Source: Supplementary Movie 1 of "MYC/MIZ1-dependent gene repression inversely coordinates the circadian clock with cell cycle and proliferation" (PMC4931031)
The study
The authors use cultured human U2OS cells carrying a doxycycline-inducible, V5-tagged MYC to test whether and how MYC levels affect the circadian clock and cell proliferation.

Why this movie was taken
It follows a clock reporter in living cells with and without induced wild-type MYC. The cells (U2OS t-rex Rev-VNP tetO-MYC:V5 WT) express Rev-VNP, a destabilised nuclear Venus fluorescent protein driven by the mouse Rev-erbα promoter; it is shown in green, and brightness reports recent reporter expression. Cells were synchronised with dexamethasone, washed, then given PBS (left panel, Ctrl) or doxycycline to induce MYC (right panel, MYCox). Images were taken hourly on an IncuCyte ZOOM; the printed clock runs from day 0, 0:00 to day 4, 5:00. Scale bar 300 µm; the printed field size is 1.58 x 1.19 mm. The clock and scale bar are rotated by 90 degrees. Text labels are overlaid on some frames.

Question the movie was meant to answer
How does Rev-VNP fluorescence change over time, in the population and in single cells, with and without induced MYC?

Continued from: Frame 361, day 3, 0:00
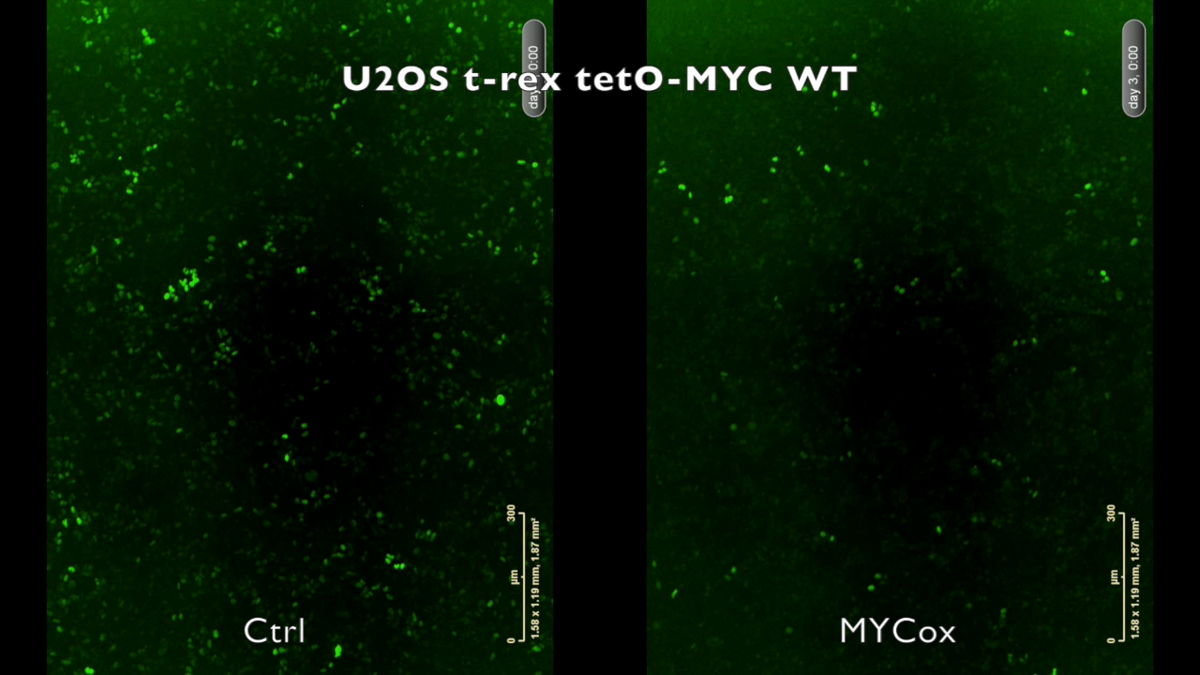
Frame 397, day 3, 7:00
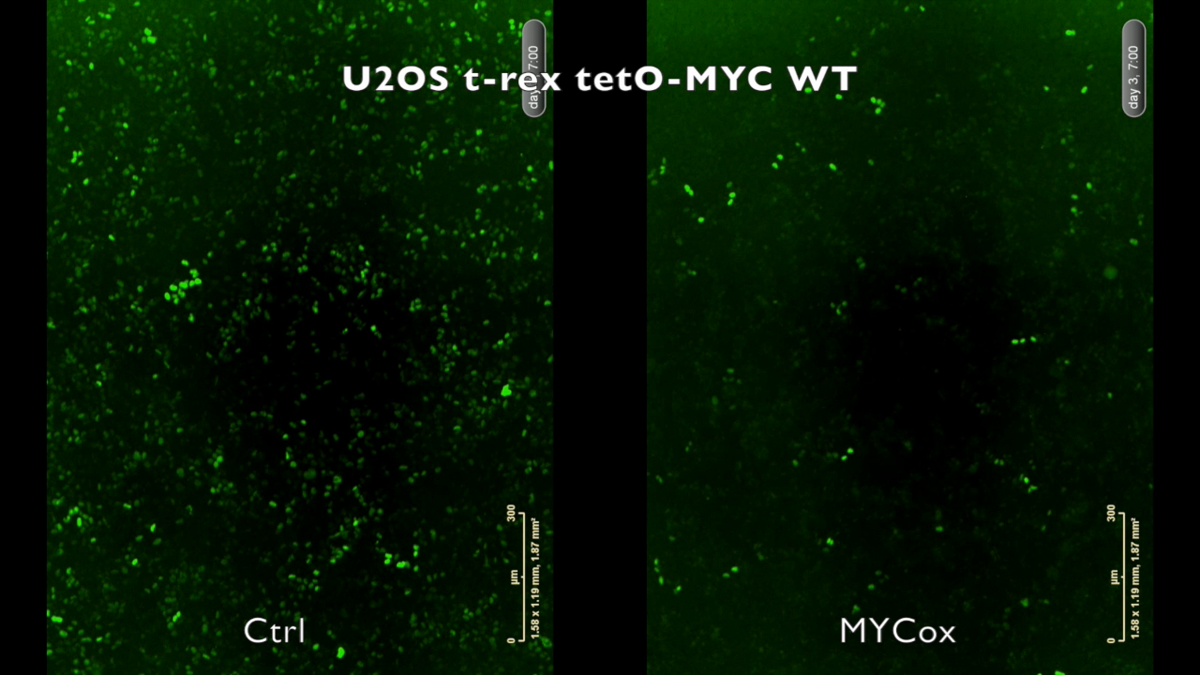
Control cells carry their third large rise to a broad crest. Rev-VNP keeps climbing through about 79 h, more gradually than before, and many more nuclei become visible, even in the dark centre. With earlier crests near 27-28 and 53-54 h, the roughly 26 h spacing holds, so BMAL1:CLOCK is probably still driving the promoter ahead of PER/CRY repression. Proliferation may add nuclei to this crest, but existing cells also brighten. Phase still differs between cells: the tight cluster that lit early stays bright with little further gain, while a diagonal string of neighbours brightens mainly from 74-76 h.

MYCox cells do not join this rise. Most of their nuclei stay faint or fade further, while a few bright cells gain signal from about 75 h, including a row of three neighbours that began to brighten around 70 h. So the population is starting to split, and some cells can still activate the promoter, which argues against general loss of reporter function. The low output coincides with a control crest, which a weak, displaced rhythm would predict, but sustained repression in most cells fits too. Another broad MYCox recovery as control cells fall would favour rhythm.

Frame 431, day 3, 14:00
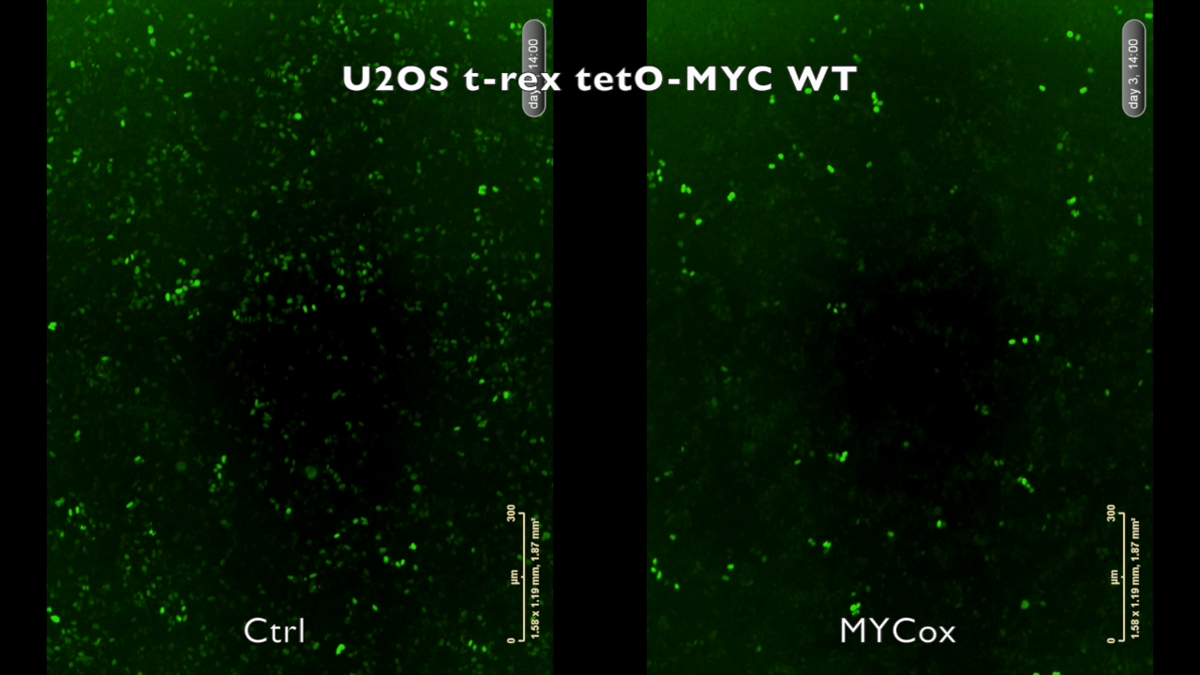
Control cells turn down from their third large crest and begin another shared fall. Rev-VNP holds to about 80-81 h, weakens through 82-84 h, and by 86 h many fainter nuclei have dropped out of view, especially in the lower part of the dark centre. Earlier declines set in at about 29 and 55 h, so this one keeps roughly 26 h timing, as expected if PER/CRY are again restraining BMAL1:CLOCK while destabilised Venus is cleared. The tight cluster that lit early now dims as a group, supporting a shared phase, whereas an arc of nuclei along the upper edge of the dark centre stays lit and probably lags.

MYCox cells change little as a population: most nuclei remain barely visible, and the gain is confined to a few bright cells, including the row of three, which go on brightening. Their steady gain without a shared turn looks more like continued promoter output or slow reporter accumulation than cycling. This is not the broad recovery that would favour a displaced rhythm. The 60-64 h recovery came several hours after control cells began to fall, so its absence does not yet exclude one, but lasting repression in most cells is now at least as plausible.

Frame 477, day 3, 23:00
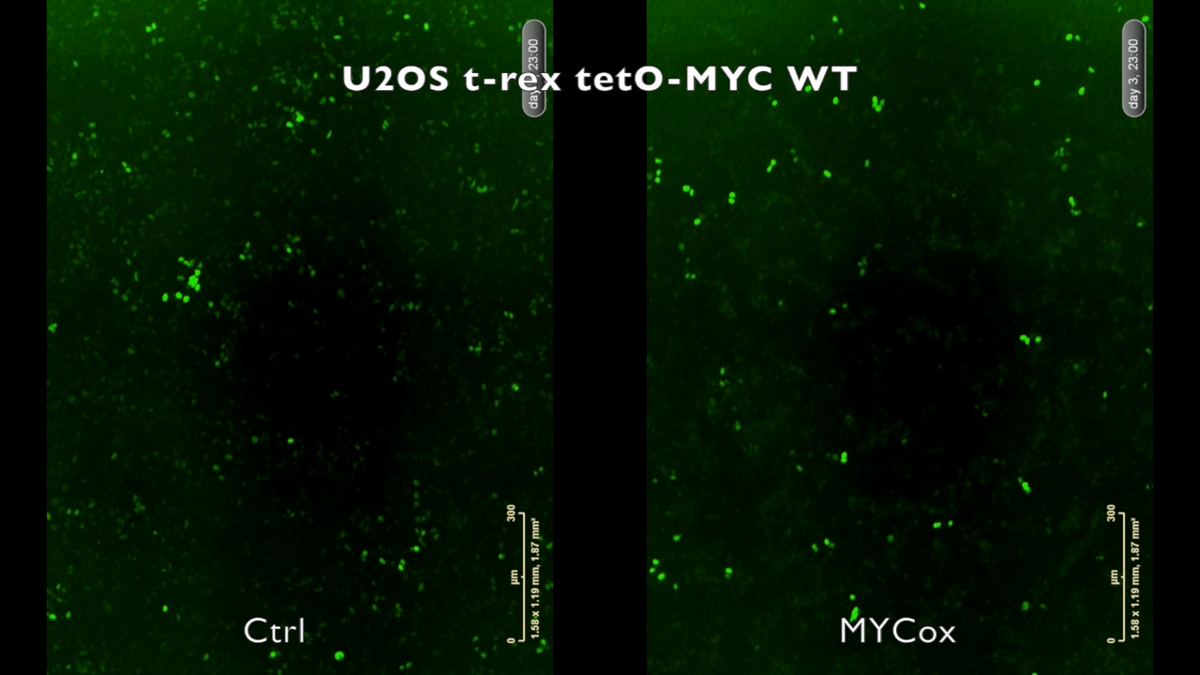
Control cells finish this fall and reach a fourth trough near 93 h, with only a few beginning the next rise. Most nuclei fade by 89-92 h, including the arc above the dark centre, whose later loss supports phase lag rather than permanently high expression. PER/CRY probably hold BMAL1:CLOCK down while Venus is cleared. This trough is shallower than the last two: more nuclei stay visible than at 66 h, and over three times as many as at 40 h. There are probably more cells, and their clocks are probably drifting apart. The tight cluster has lost almost half its signal by 88-89 h yet still outshines its surroundings, then brightens from 90 h and is far the strongest group by 95 h, about 4-5 h ahead of the population and about a day after its last early rise. Its cells therefore probably share a phase, perhaps through common descent. More of its nuclei are visible, through reactivation, division or both. Elsewhere, a few faint nuclei may be returning by 95 h.

MYCox cells stay split without a shared change: the bright nuclei persist at nearly constant brightness, and the faint majority does not gain. With no broad recovery as control cells fall, a displaced rhythm looks less likely than lasting repression, or cycling too weak or unsynchronised to see.

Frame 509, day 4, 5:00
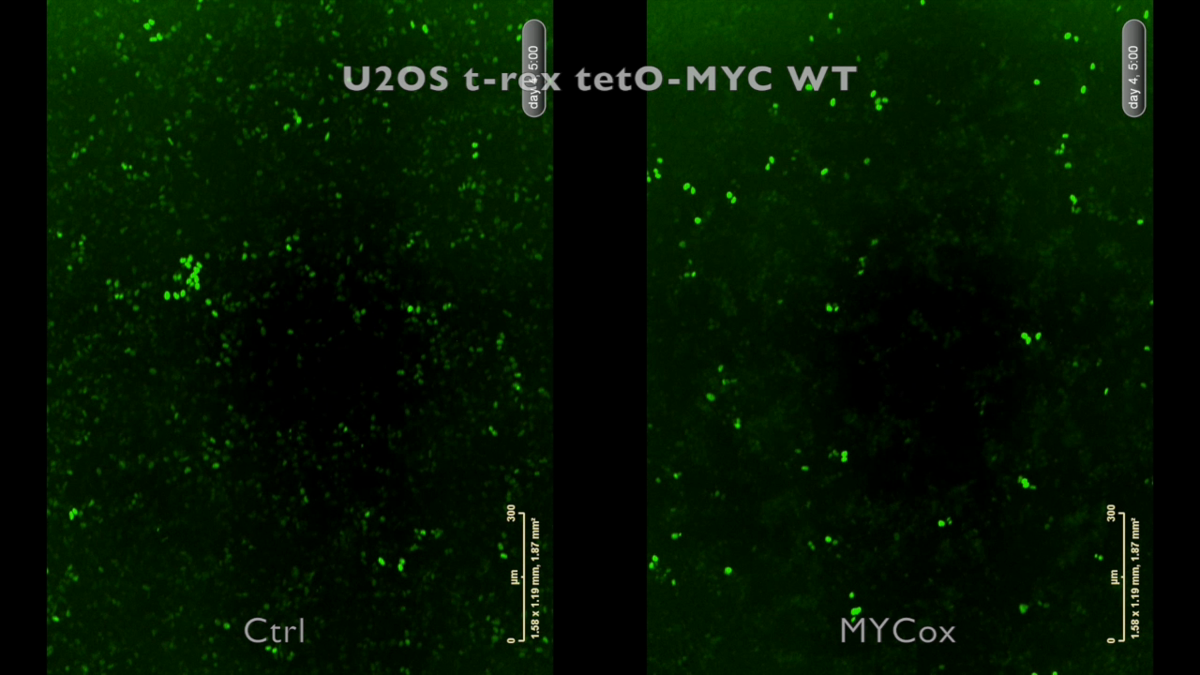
Control cells start a fourth large shared rise in Rev-VNP. Faint nuclei multiply from about 96-98 h, and by 101 h many are visible even in the dark centre. Existing nuclei brighten in place, including a row beside the dark centre, so division alone cannot explain the gain; PER/CRY decay is probably freeing BMAL1:CLOCK again. Earlier rises began near 20-22, 42-44 and 67-68 h, so the rhythm persists, though this rise comes later, about 27 h after the last trough-to-rise turn, and is more gradual, perhaps because cells are drifting out of phase. The tight cluster is already bright and gains little, keeping its lead. Recording ends before a clear crest.

MYCox cells do not follow. Bright nuclei stay bright or brighten a little, some scattered cells gain signal by 100-101 h, and most remain barely visible. This slight gain is small beside the control rise and is carried mainly by the bright cells, so it gives little support to a shared rhythm. A damped oscillation or lasting repression, through REV-ERBα or MYC-MIZ1 lowering BMAL1, fits better. The reporter alone cannot separate a stopped clock from desynchronised cells.

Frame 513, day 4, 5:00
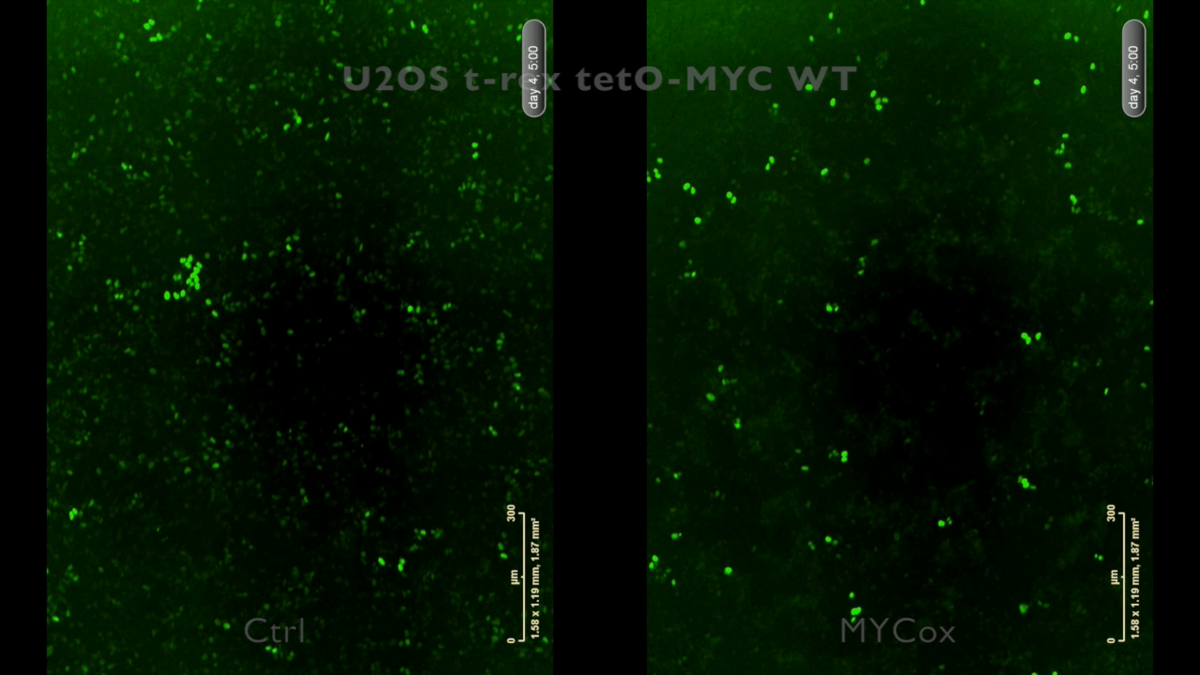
The cells do not change here, because no biological time passes: the clock stays at day 4, 5:00, and in both populations every nucleus keeps its place and its Rev-VNP brightness while the labels fade. This held final time point therefore says nothing about whether either clock has stopped.

It does fix the end state. Control cells stand partway up their fourth large rise, with many moderately lit nuclei around the brighter early cluster, whereas MYCox cells are split between a few strong expressers and a barely visible majority. Both began with mostly dim nuclei and a few brighter ones, so MYCox cells have passed through early activation, a long climb to about 43 h, a decline with one brief recovery, and a late state of low output in most cells. That history fits MYC first raising Rev-erbα promoter output and then weakening the clock. Other work offers two routes to lower BMAL1, induction of REV-ERBα and direct repression by MYC with MIZ1, which may act together [PMC5376643]. This movie cannot separate them, and without a second nuclear marker, cell loss cannot be told from a silent reporter. BMAL1 measurements and single-cell traces would help.

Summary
In these U2OS cells, Rev-VNP reports recent Rev-erbα promoter output. Other work shows BMAL1:CLOCK driving this promoter until PER/CRY repress it, in a loop of about 24 hours. After dexamethasone, control cells rise briefly to about 6 h, fade by 14-18 h, then brighten and dim together. Large rises begin near 20-22, 42-44, 67-68 and 96 h, with crests near 28, 53-54 and 79 h and troughs near 16, 40, 66 and 93 h. Single cells keep some phase differences, and the last trough is shallow, as expected if clocks drift apart. Proliferation probably adds nuclei, but existing nuclei also brighten and dim.

MYCox cells rise about fivefold by 9 h, far more than control cells. They dim to about 18 h, rise again alongside the control cells, but keep climbing through the second control trough to about 43 h. They fade from about 49-51 h, recover briefly at 60-65 h, then settle low; from about 75 h a few strong expressers stand among a barely visible majority. MYC probably raises promoter output first and then weakens the loop by lowering BMAL1. Other work proposes induced REV-ERBα and direct MYC-MIZ1 repression, possibly together [PMC5376643]; none of these proteins is seen here.

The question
Control Rev-VNP oscillates with a period of roughly 24-27 hours in the population, and many nuclei rise and fall in place. Induced cells show early activation, one long swell, a brief recovery and then low output in most cells, without the control rhythm. The movie answers this clearly for the populations: compare 14 h, 27 h (both positive), 40 h (opposed), 57 h, 72 h, 79 h and 101 h. It answers only partly for single cells, because motility, crowding, uneven background and hourly sampling make faint nuclei hard to follow. Damped, displaced and desynchronised clocks cannot be separated, nor can a silent reporter from lost cells.

Doxycycline without MYC is not shown, but the companion movie of induced V393D MYC is close to that control. Those cells keep cycling with their own PBS control, with crests near 30, 54 and 80-84 h, so doxycycline alone is an unlikely cause of the lost rhythm. The equivalent V394D mutant fails to bind MIZ1 [PMC2879254], which favours a part for MIZ1 if the two proteins reach similar levels.

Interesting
First, MYCox cells end up split. The bright minority holds or gains signal from 75 to 101 h, without the rises and falls of control cells, while the faint majority stays flat. The bright cells may have lost MYC, escaped repression or slowed division so that Venus accumulates. The split is clear; the cause is uncertain. V5 staining matched to each cell's reporter history, with BMAL1 and EdU, would test it.

Second, the early MYCox activation may not be simple E-box binding. V393D cells given doxycycline rise about 2.6-fold by 9 h, like their control, whereas cells with wild-type MYC rise about fivefold. MIZ1-binding mutants are reported still to activate E-boxes [PMC5376643], so the difference is unexpected. It rests on one field per condition and unknown MYC levels, so I hold it loosely. Matched V5 blots and a reporter with mutated E-boxes would test it.

Third, a tight control cluster rises ahead of its neighbours, by about 2 h near 66 h and 4-5 h near 90 h, suggesting phase inherited within a clone or shared locally, and perhaps a slightly shorter period. The early rise is fairly clear; its origin is a guess. Lineage tracing, or mixing two barcoded populations, would separate descent from local signalling.

